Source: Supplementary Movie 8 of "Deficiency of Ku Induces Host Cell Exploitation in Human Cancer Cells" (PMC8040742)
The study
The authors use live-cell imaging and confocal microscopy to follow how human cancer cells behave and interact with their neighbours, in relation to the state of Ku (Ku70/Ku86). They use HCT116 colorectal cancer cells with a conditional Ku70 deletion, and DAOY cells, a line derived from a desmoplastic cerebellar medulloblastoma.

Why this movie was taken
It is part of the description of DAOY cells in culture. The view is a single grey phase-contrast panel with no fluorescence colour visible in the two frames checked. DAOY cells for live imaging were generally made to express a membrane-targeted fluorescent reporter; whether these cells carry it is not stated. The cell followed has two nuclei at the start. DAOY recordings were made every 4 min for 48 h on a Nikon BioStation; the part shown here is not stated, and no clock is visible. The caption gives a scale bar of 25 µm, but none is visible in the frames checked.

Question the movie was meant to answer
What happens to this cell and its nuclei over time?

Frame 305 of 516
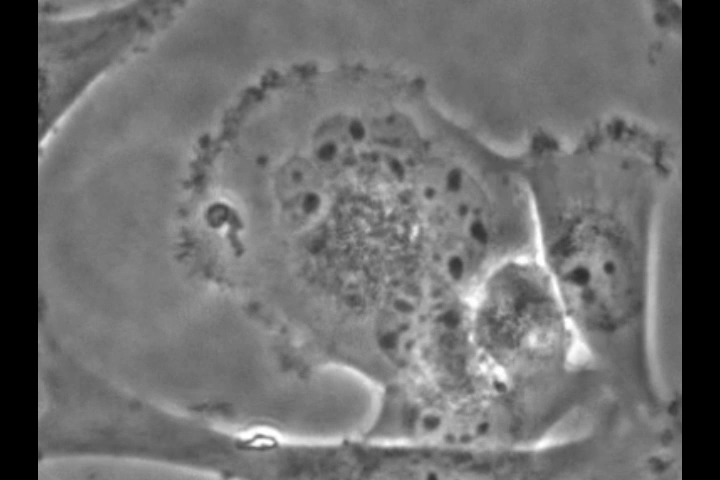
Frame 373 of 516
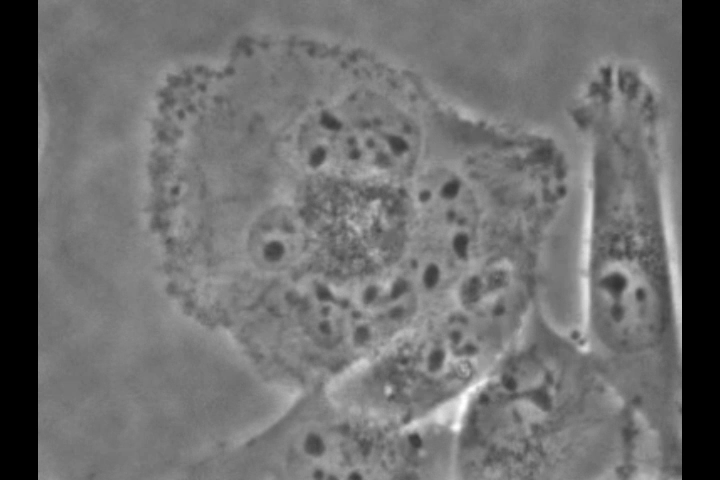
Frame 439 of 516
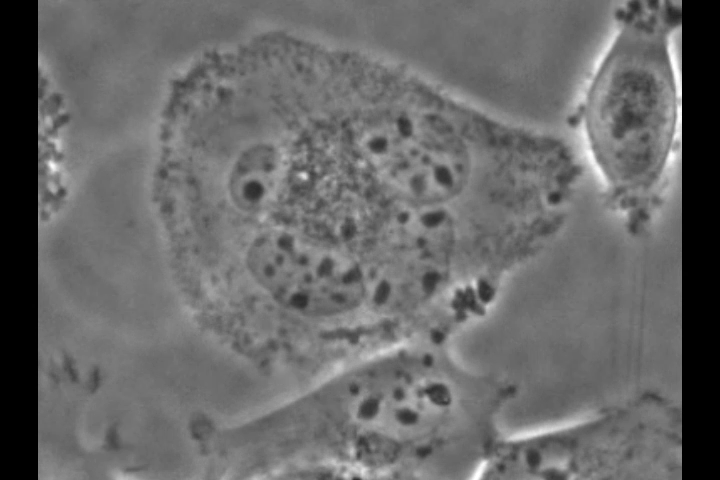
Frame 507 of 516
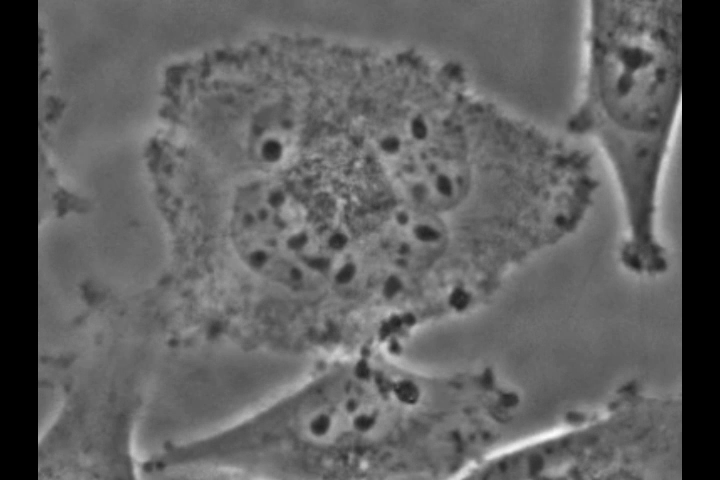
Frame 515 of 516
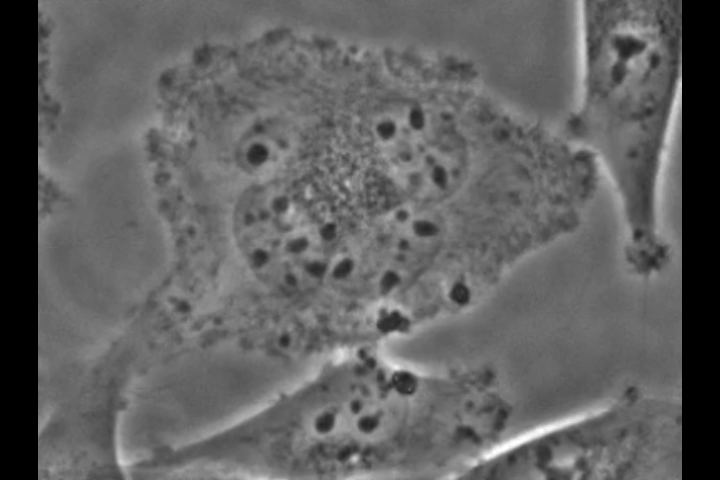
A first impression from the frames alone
The four nuclei turn as one locked unit: each spins by about the angle it orbits, after an abrupt start. The notes report the ring orbiting clockwise. The nucleoli also show each nucleus spinning. In the upper nucleus, the line from its two close nucleoli to the third holds nearly the same direction from 324 to 373. By eye it then turns clockwise about 15° by 382, 35–40° by 412–441 and 50–58° by 470–515. The right nucleus also turns about 50°, and nucleolar spacing inside each is kept. This matches the orbit estimated in the notes (30–45°, then 15–25°). Nuclei pulled separately along tracks need not spin by the same angle, so coupling through a shared microtubule or actin body around the granular centre is likelier. Turning starts within about two recorded images (373–382), as the cell begins to extend its corner toward the far-right neighbour, and slows once that corner reaches the neighbour. Dynein turns single nuclei in other cells; orientation-locked turning of a four-nucleus ring is the unusual part. The motor is a guess.

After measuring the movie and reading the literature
Nuclei of a four-nucleus cell turn, loosely coupled
In one cancer cell that failed to divide, three large nuclei around a shared granular centre each spin and orbit about 50-65 degrees clockwise, but the smallest nucleus spins far more than it orbits and the nuclei do not start together, so the four are not locked.

Untested first: there is one cell and one ring, no cytoskeleton is visible, nothing was perturbed, the granular centre's own rotation was not measured, and the cell-outline control was weak. Any coupling structure, motor or trigger is a guess.

After a binucleate DAOY cell fails to divide, it spreads with its nuclei around a granular centre. The first reader proposed that four nuclei turn as one locked unit, each spinning by about its orbit, after an abrupt start at 373-382.

The file holds 120 distinct images in 516 frames, probably 4 min apart by comparison with Movie 6. I followed nucleoli within each nucleus; earlier frames and the left nucleus needed hand marking.

The turning is real. From 372 to 514 the upper, right and lower nuclei spin 49, 58 and 65 degrees clockwise and orbit 66, 53 and 61. Agreement is within 5 degrees in 2 of 4 nuclei and 17 in 3 of 4. The outline does not turn comparably: its measured shift is up to 12 degrees counter-clockwise on a poor mask, the corner by eye about 10 degrees clockwise.

The locked unit fails. The small left nucleus swings about 95 degrees between 368 and 372, then spins about 89 while orbiting 40; at 394 its orbit is still zero. This is uncertain by tens of degrees, but not a match. Lower and right nuclei start by 368, the upper after 372. The right lags by about 17 degrees at 394, the upper reverses briefly, and ring radii change. The start is staggered over 3-5 images. The corner is already there by 351-364, so a polarity trigger cannot be judged.

Before mitosis, the same cell's right nucleus spun 69 degrees while the nuclear pair turned 22, so spin without matching orbit also occurs. Four other movies gave no comparable ring, two of them seen only in overview; binucleate HCT116 cells show one turning and one nearly still pair by eye.

Best reading: nuclear rotation with loose coupling among three large nuclei (about 60%); crowding and flow remain possible (25%). In its text, captions and Figure 3 the paper treats this movie only as failed cytokinesis; Figures 1, 2 and 4 were not opened. The nearest paper opened, PMC2669054, shares failed cytokinesis and its returned passages mention no rotation. Classic rotation papers are remembered, not retrieved. Modest interest.

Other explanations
1. One locked four-nucleus body. For: 3 of 4 nuclei end with similar spin and orbit. Against: left nucleus, staggered onset, changing radii. About 3%.
2. Nuclei moved by crowding and cytoplasmic flow, without a shared coupling body. For: the lower nucleus is emerging from beneath neighbouring cells at 338-377 and moves early with the right one, upper last; radii change. Against: rolling contact alone would tend to counter-rotate neighbours, yet net turning is all clockwise. About 25%.
3. Independent nuclear spins that happen to agree. For: before mitosis spin and orbit did not match, and one ring gives no statistics. Against: three nuclei agree in sign and roughly in size. About 10%.
4. Whole-cell or camera rotation. Against: the outline does not turn by 50 degrees and its measured shift is counter-clockwise, though that mask is poor. About 2%.
5. Polarity trigger from the corner. For: timing is near. Against: the corner is already present at 351-364 and turning continues later. One event; cannot tell.
6. Tracking error. Some automatic tracks failed. The net turn of the large nuclei is obvious by eye; the left total is the doubtful number.

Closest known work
PMC2669054 is the nearest paper opened (by keyword): live imaging of sarcoma cells becoming multinucleate by failed cytokinesis. Same: the route to multinucleation. Left as new: turning of the nuclei; the passages returned mention no rotation, but the whole paper and its videos were not examined. Openings only: PMC2850381 (dynein and kinesin-1 at nuclear pores position nucleus and centrosomes); PMC5640514 (nesprin-1 and nuclear positioning in muscle); PMC4263375 (nuclear rotation in mouse spermatocytes). From memory, not retrieved: Levy and Holzbaur 2008 (fibroblasts), Wilson and Holzbaur 2012 (myotubes), Kumar 2014 (actomyosin). These are leads; the "known kind" label rests on them and on PMC4263375.

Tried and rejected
Automatic tracking backwards from 372 jumped to other blobs and was replaced by hand seeds snapped to nucleoli. Left-nucleus tracking collapsed onto one nucleolus; listed LoG peaks were assigned by hand. The left value at frame 497 (-217) is a missing entry and ignored. Outline segmentation merged with neighbours. My first draft said the outline turned about 10 degrees without noting that the measured sign was counter-clockwise, and said the left nucleus swung before its orbit began; its orbit was measured only from 372. It also suggested stronger coupling in the ring than in the earlier pair; one case of each cannot show that, and it is withdrawn.

